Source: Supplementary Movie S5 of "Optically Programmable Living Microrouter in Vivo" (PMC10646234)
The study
The authors use scanning optical tweezers (1064 nm laser) in a blood vessel in the tail of living, anaesthetised adult zebrafish to trap five of the fish's own red blood cells, arrange them in a pentagon and spin each one with a chosen direction and speed. They study the local fluid flow this makes and how it acts on small objects nearby.

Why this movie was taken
It tests one small target, a cell nucleus taken from a red blood cell (radius about 1 µm), while the rotation of individual cells is switched. Transmitted-light, unstained, single view. In the labelled opening frame the cells are numbered 1 to 5, red dashed circles with arrowheads mark rotation direction, the gaps between neighbouring cells are called Ports 1 to 5, and the target is marked at Port 2. The movie may contain several runs in sequence. A label seen in the last frame reads 'Speed: X2'; no clock or scale bar is visible in the frames checked.

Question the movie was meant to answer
How does the target move relative to the five cells and the gaps between them as the cells' rotation is changed?

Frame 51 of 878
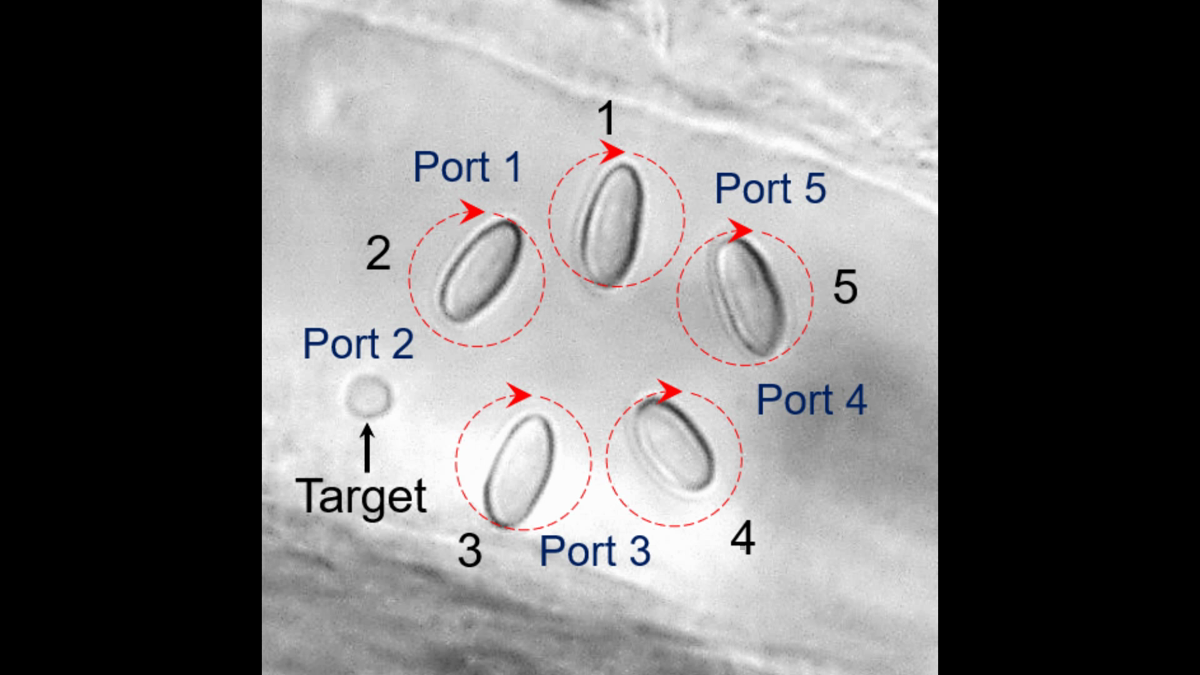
The fish's own red blood cells are being used here as tiny rotors inside a living vessel, with vessel walls bounding the plasma on both sides of the ring. Zebrafish erythrocytes are nucleated, flattened ovals that the heartbeat normally carries along passively. Here a scanning laser trap holds five of them in a pentagon and can spin each one on the spot, so that it drags the surrounding plasma with it. At this scale viscosity dominates and inertia is negligible, so the flow should follow changes in rotation almost at once.

What matters is how neighbours turn. Two cells turning in opposite senses move plasma the same way through the gap between them, inward or outward, whereas two turning in the same sense oppose each other there and mainly shear the fluid. The experiment asks whether switching individual cells can steer a small body through these ports.

All five cells are marked for clockwise rotation, though a single frame cannot show them spinning. Their smooth oval outlines suggest they are intact, and their long axes point in different directions. The target nucleus, a small pale sphere without the oval outline of a whole red cell, lies outside the ring at Port 2, between cells 2 and 3, and the central space is empty.

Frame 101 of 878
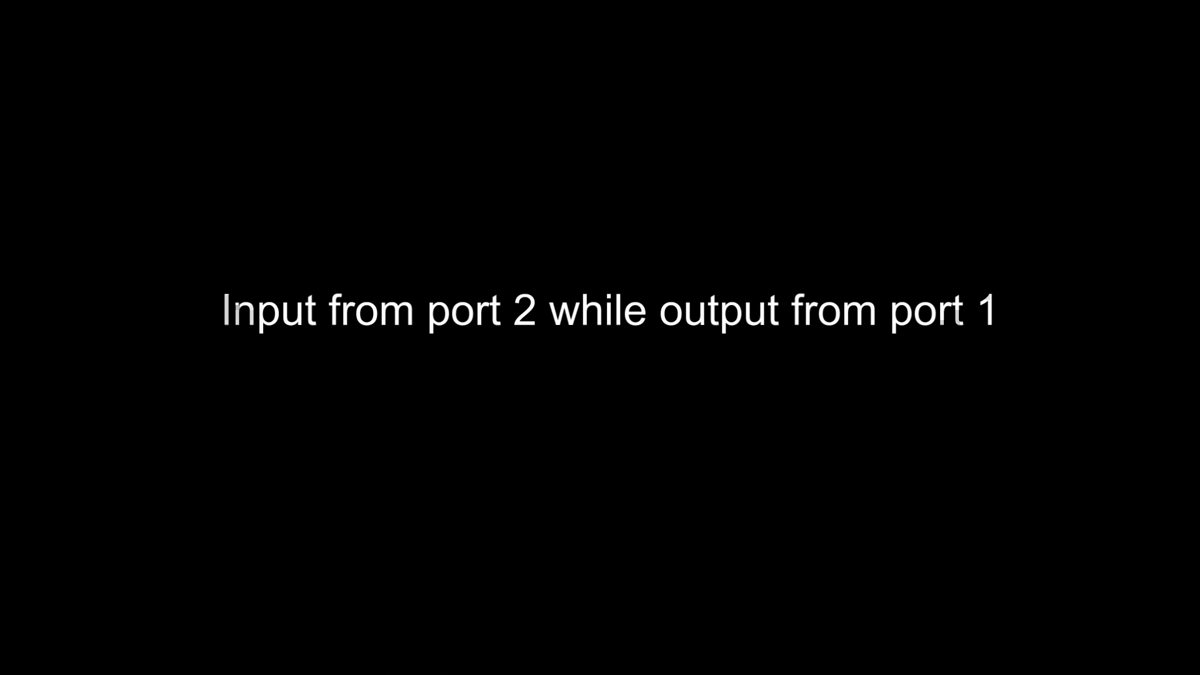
No cells are visible at this point: a title card introduces the first run, "Input from port 2 while output from port 1", so the nucleus has not yet been shown to move.

The chosen route makes sense because both ports flank cell 2. If all five cells turn clockwise, as marked earlier, every pair of neighbours opposes each other and there should be little net flow through the gaps. Reversing cell 2 alone to anticlockwise would probably be enough: with cell 3 it would drag plasma inward through Port 2, and with cell 1 it would push plasma outward through Port 1. Plasma is nearly incompressible, so inflow needs a matching exit, and this arrangement supplies one.

The nucleus should then be carried around the inner side of cell 2. That is a prediction for the coming frames; staying outside, or leaving by another port, would argue against it.

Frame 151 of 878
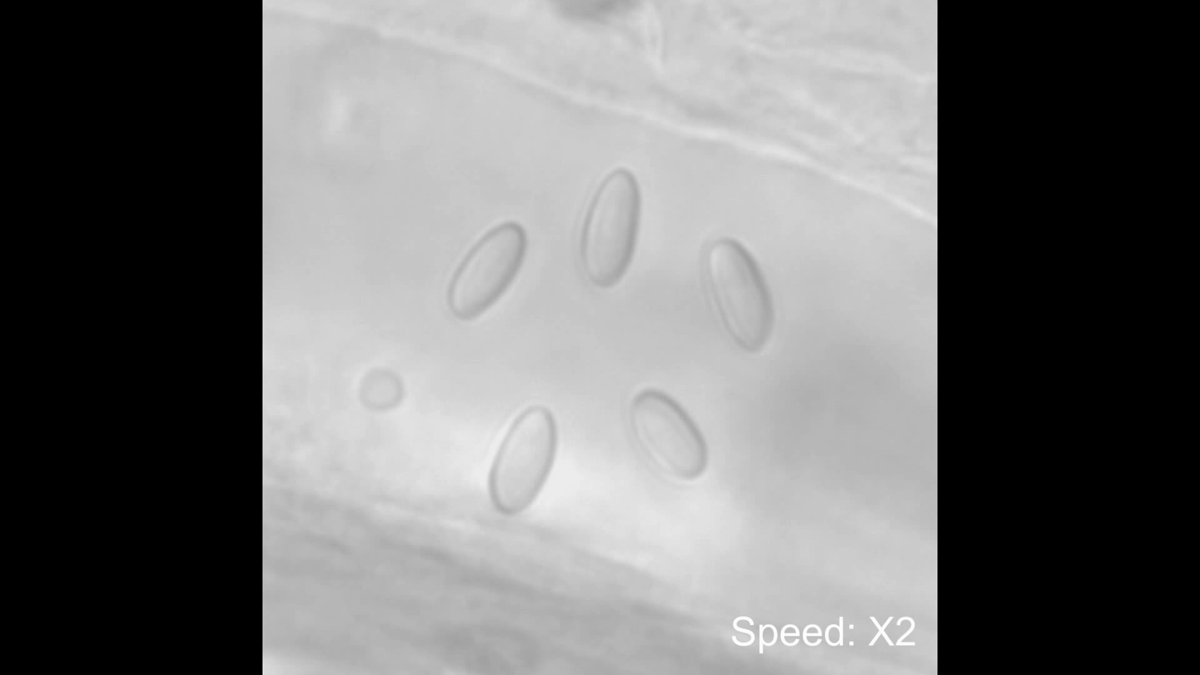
The run has begun with the nucleus still waiting outside the ring at Port 2, about one red-cell length from the gap between cells 2 and 3. It has not entered, so the predicted route around the inner side of cell 2 is neither supported nor weakened. The title card came in between, and one live frame cannot show which way any cell is turning.

The five red cells keep their pentagon and smooth oval outlines, so the traps are holding them without obvious damage. No other blood cells lie in this stretch of lumen, which probably helps: ordinary blood flow or a collision could easily override the weak local flow.

The nucleus's distance matters. Flow driven by a small spinning body fades steeply with distance, so the nucleus should approach slowly at first and speed up as it nears the gap, if cells 2 and 3 are drawing plasma inward.

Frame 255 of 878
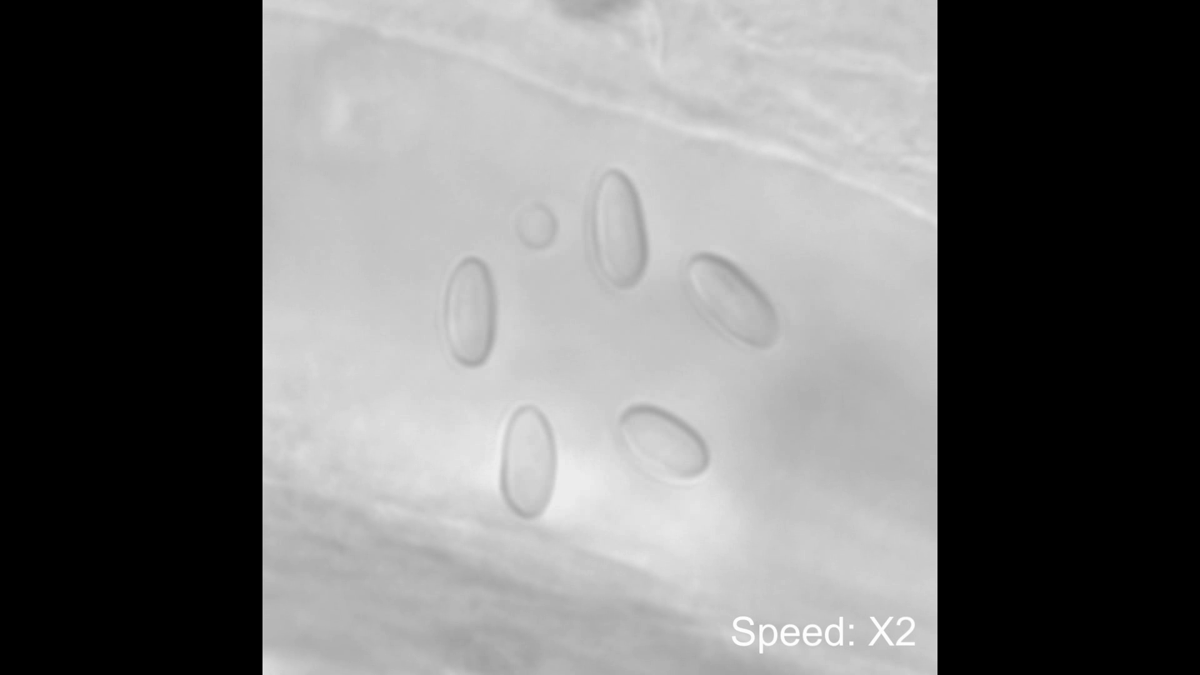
The nucleus takes the routed path in three stages: it enters through Port 2, is held inside, and is now just passing outward through Port 1 between cells 2 and 1. Cell 2 does the switching. All five cells turn clockwise at first, each about once every ten frames. Cell 2 alone reverses near frame 159, turns clockwise again from about 207, then reverses once more near 240, while the other four keep turning clockwise. An extra whole turn between sampled frames cannot be excluded, but this pattern fits the marked direction and the route. With cell 2 anticlockwise, cells 2 and 3 should draw plasma in while cells 2 and 1 push it out.

The nucleus stays put until about 185, over 20 frames after cell 2 reverses, so a trap may have held it. It then gathers speed steadily, from under 0.1 to over 0.3 of a red-cell length per two frames by 197, as expected for inflow strengthening toward the gap.

Inside, it overshoots toward cell 5, then drifts back about 0.6 of a length while all cells turn alike, so this pause is probably a deliberate hold as well as weak central flow. Each cell pivots well off its centre, so the gaps widen and narrow as they turn.

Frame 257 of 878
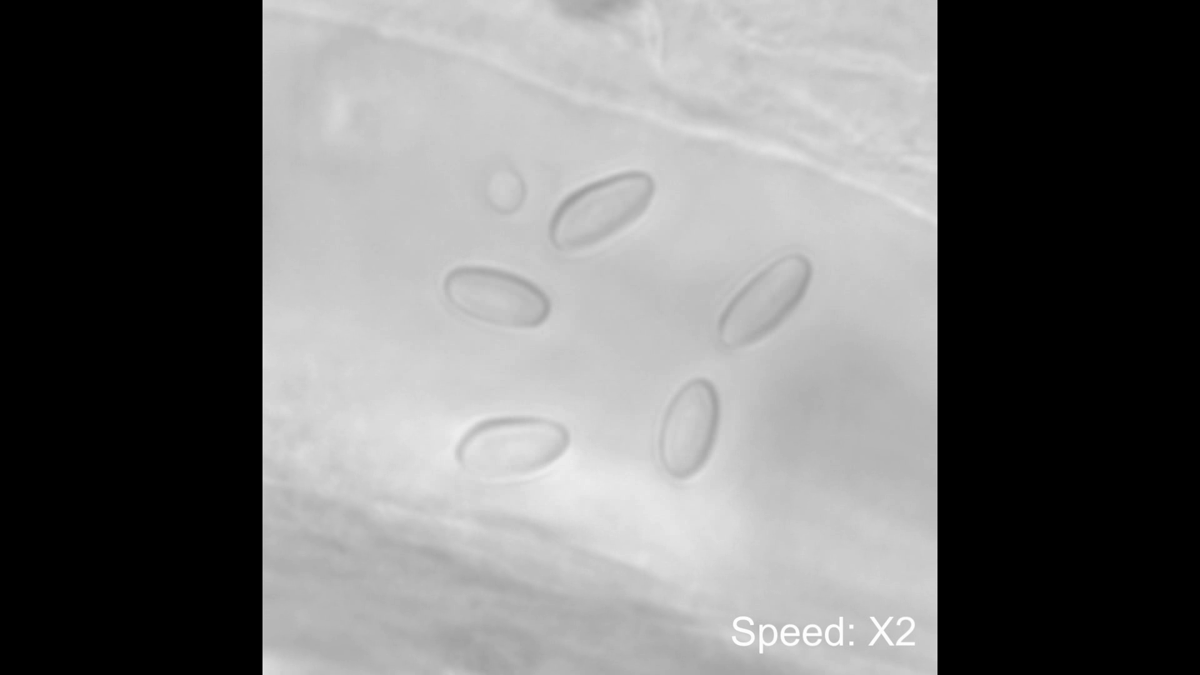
The nucleus completes its exit through Port 1, moving about 0.4 of a red-cell length farther out, and now lies in open plasma beyond cells 1 and 2. So the ring has taken it in at one port and delivered it out of the chosen neighbour.

The five cells keep the exit pattern to the end. Each turns by roughly 60 to 85 degrees between these two frames: cell 2 anticlockwise, the other four clockwise. Because the cells pivot off-centre, the swing of each cell's middle shows which end is leading, so half-turn errors can be ruled out. If every direction were the other way, cells 1 and 2 should draw plasma inward at Port 1, against the nucleus's motion. Rotation and transport therefore agree on cell 2 anticlockwise.

Both cells flanking the port sweep their near sides outward, so they probably carry the nucleus with the plasma rather than by touching it; it stays clear of both outlines. If this flow is what moves it, the nucleus should slow as it gets farther away.

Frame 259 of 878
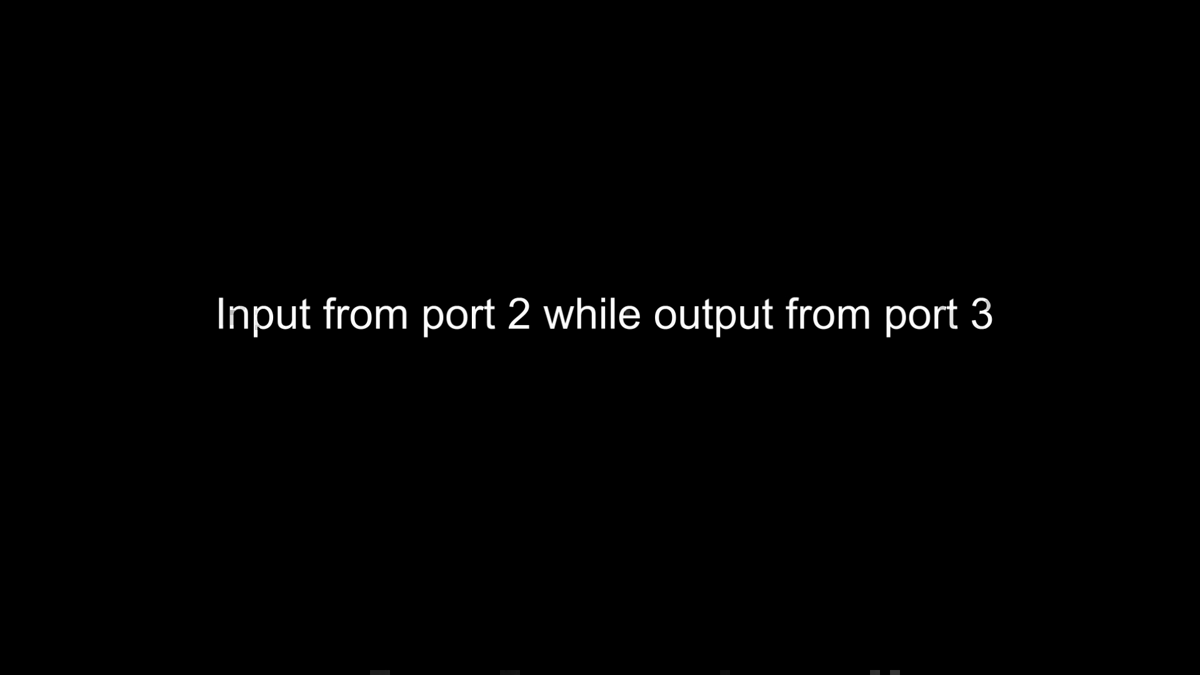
The first run ends here with a title card, "Input from port 2 while output from port 3". No cells are visible, so whether the nucleus slows in open plasma beyond Port 1 remains untested.

The new task keeps the entrance but moves the exit to the gap on the other side of cell 3. Two schemes could do this. In a fixed pattern, cell 3, which now flanks both ports, would be the odd one out: cell 3 clockwise and the other four anticlockwise, so that cells 2 and 3 draw plasma inward at Port 2 while cells 3 and 4 push it outward at Port 3. In a staged scheme, as the first run's hold suggests, cell 2 would reverse for entry, all cells would turn clockwise to hold the nucleus, and cell 4 alone would then reverse to open Port 3 as the outlet.

A path curving around the inner side of cell 3 would favour the fixed pattern, and a central pause would favour staging. Leaving through Port 1 again would suggest a fixed background drift rather than steering by the cells' rotation.

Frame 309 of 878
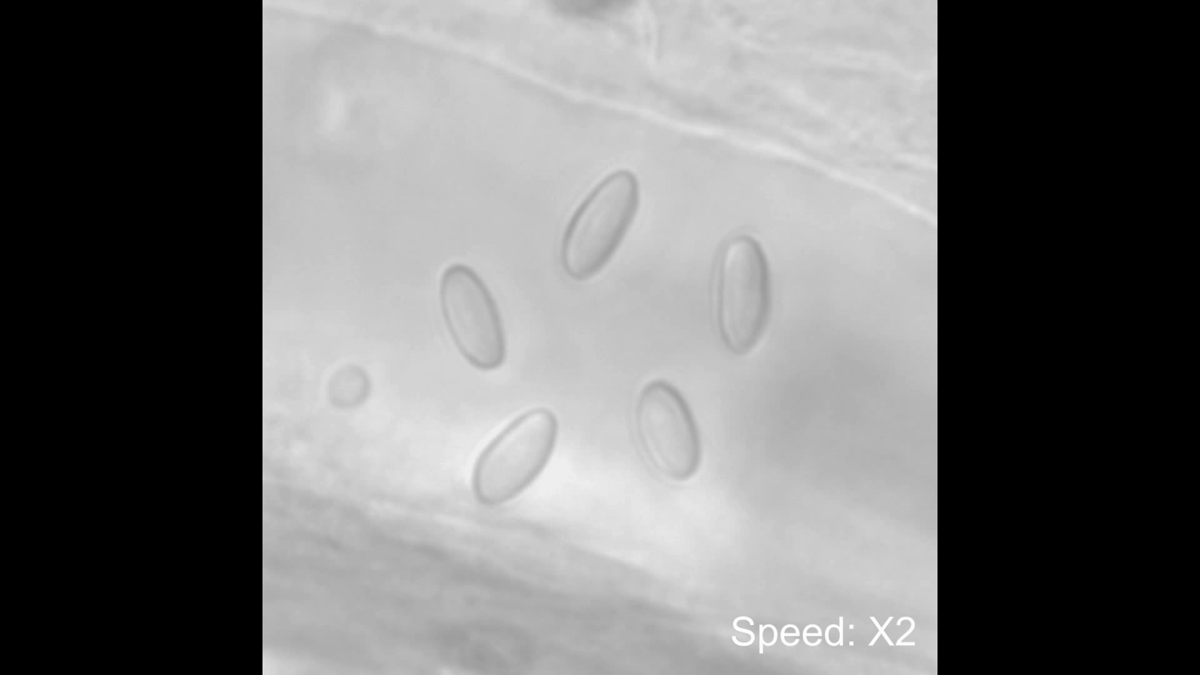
The second run begins from nearly the same starting state as the first: the nucleus is again outside Port 2, a little over one red-cell length from the gap between cells 2 and 3. It was last seen beyond Port 1, so the operators probably carried it back with a trap during the cut, although it could be a different nucleus. The common start makes the comparison useful: if the exit changes, the entry side cannot explain it.

The five red cells still form an open pentagon with smooth, unbroken outlines, so if they are the same cells, repeated trapping and turning has not visibly deformed them. Their orientations in this single live frame cannot reveal whether the predicted switch in rotation has been made, and the route through Port 3 remains untested.

The nucleus has a softer edge than the red cells. It may lie slightly above or below their plane, where their flow would be weaker, or simply have lower contrast.

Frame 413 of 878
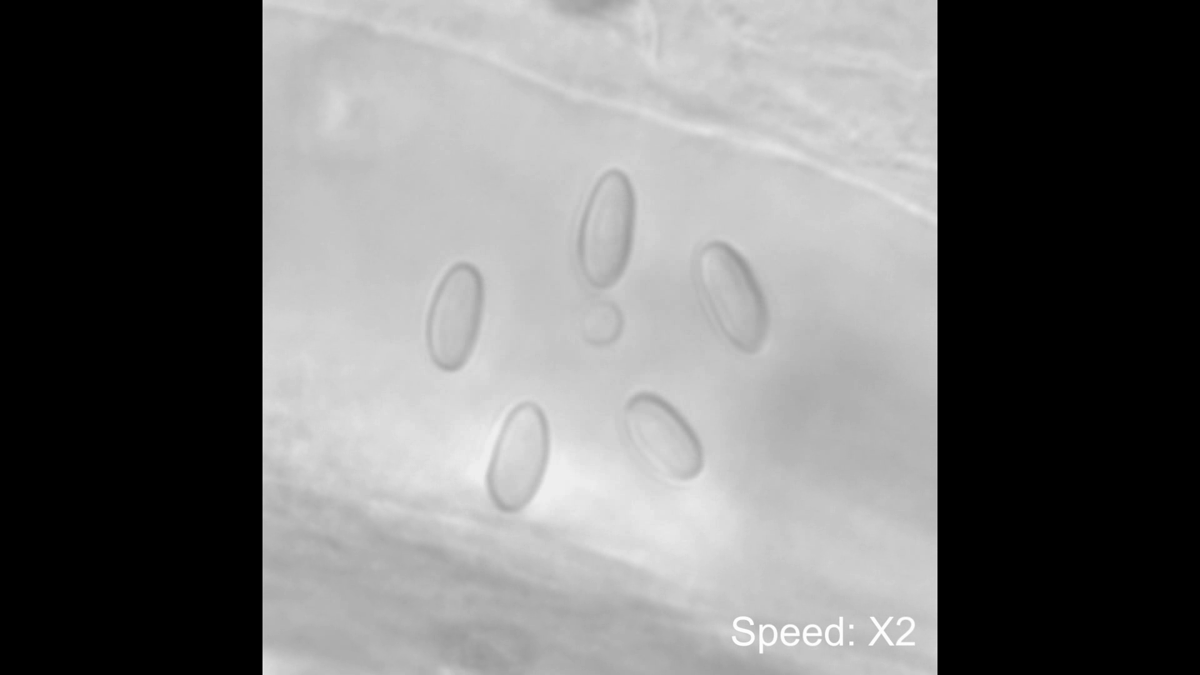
The nucleus has been drawn through Port 2 into the ring and is now held there, not yet sent to Port 3. Cell 2 again does the switching: all five cells turn clockwise at first, cell 2 alone is anticlockwise from about frame 325 to 381, and it rejoins the others from about 383. Cells 1, 3, 4 and 5 stay clockwise throughout, which argues against the fixed pattern with cell 3 as the odd one out.

The nucleus stays still until 357, over 30 frames after cell 2 reverses, then starts abruptly, covering 0.4 of a cell length by 361 and about 2 lengths by 378. That quickening fits inflow strengthening toward the gap, while the late, sudden start suggests a trap held it first.

Once cell 2 turns clockwise again, the nucleus stops advancing and remains near the inner end of cell 1. With all neighbours turning alike, they oppose each other at every port, so little plasma should cross the ring. The nucleus does not sit still, though: it wavers by a few tenths of a length, as if rocked by the passing cell ends. It is therefore probably loose in moving plasma, not trapped.

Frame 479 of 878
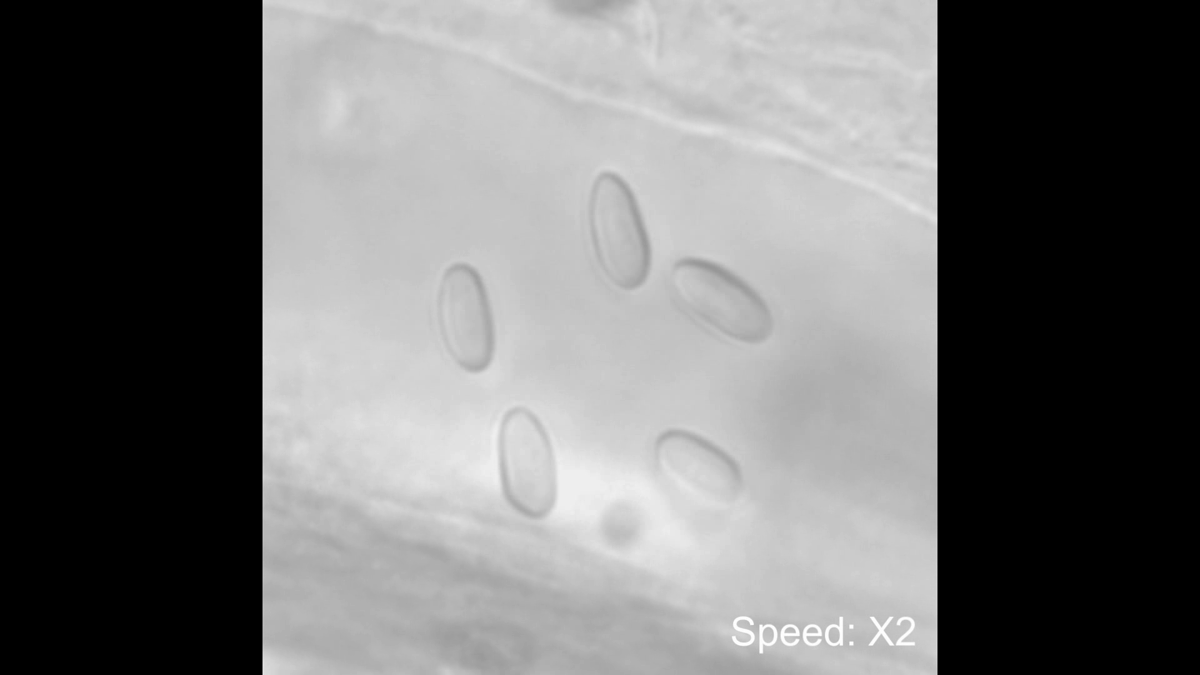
The nucleus leaves through Port 3 as requested, so the same entrance now leads to a different exit, which argues against fixed background drift. The hold lasts until about frame 433, with all five cells turning clockwise. Cell 4 then nearly stops for a few frames and by about 437 is turning anticlockwise at the same pace, while the others continue clockwise. Cells 3 and 4 should now both sweep plasma outward through Port 3, with Port 4 as the inlet.

The nucleus answers slowly. It lingers near the ring's centre until about 457, some 20 frames after cell 4 reverses, then travels almost two red-cell lengths in 22 frames, passing between cells 3 and 4 into plasma near the vessel wall. Plasma responds to rotation almost at once, so the delay probably reflects weak central flow, with speed rising as the nucleus nears the gap. The staged scheme therefore fits this run: reverse cell 2 to admit, turn all alike to hold, and reverse cell 4 to release.

The nucleus also changes from a pale disc to a dark blur, suggesting it shifts in depth, perhaps because the flow is three-dimensional.

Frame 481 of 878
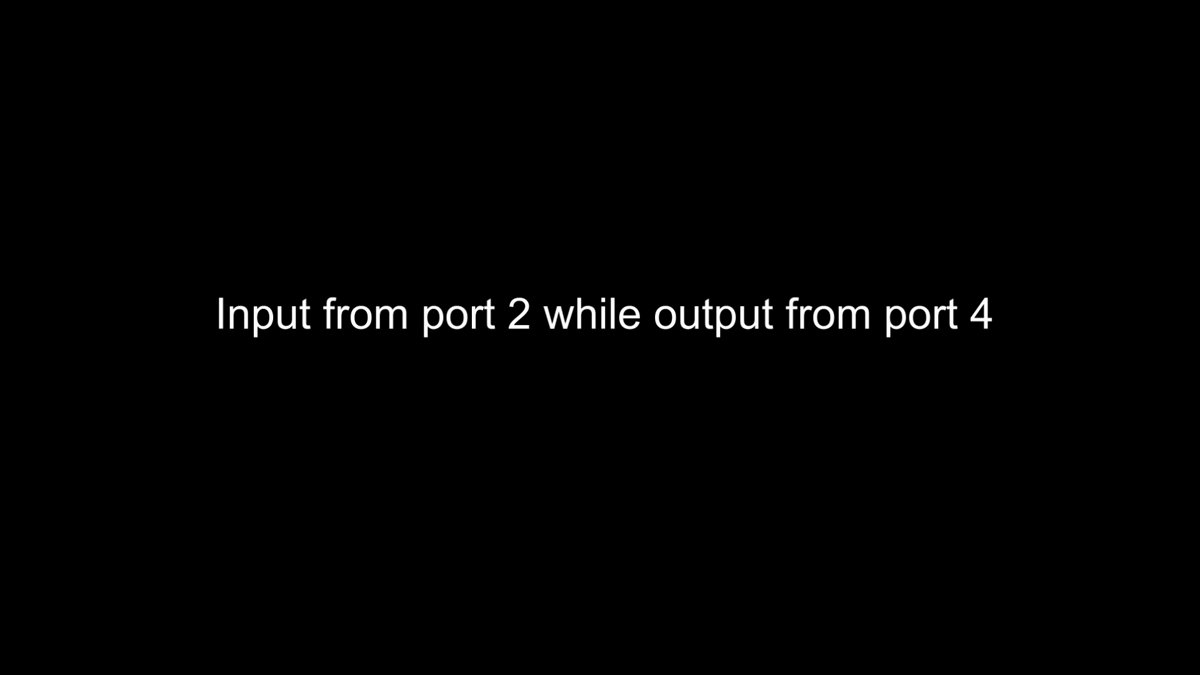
The second run ends with the nucleus just outside Port 3, and the title card for a third run replaces the view: "Input from port 2 while output from port 4". No cells are visible, so we cannot see how far the nucleus would have drifted beyond the ring.

This is a harder route, because no single cell flanks both ports and the nucleus must cross the sluggish centre. Two strategies could work. In the staged scheme, cell 2 turns anticlockwise to draw the nucleus in, all cells turn clockwise to hold it, then cell 5 alone turns anticlockwise, with clockwise cell 4 sweeping plasma outward through Port 4 and Port 5 serving as the inlet. Alternatively, with cells 1, 2 and 5 anticlockwise and cells 3 and 4 clockwise, Port 2 would be the only inlet and Port 4 the only outlet.

The first two runs favour the staged scheme. A central pause before a sudden exit would fit it again, whereas steady crossing would favour one fixed pattern.

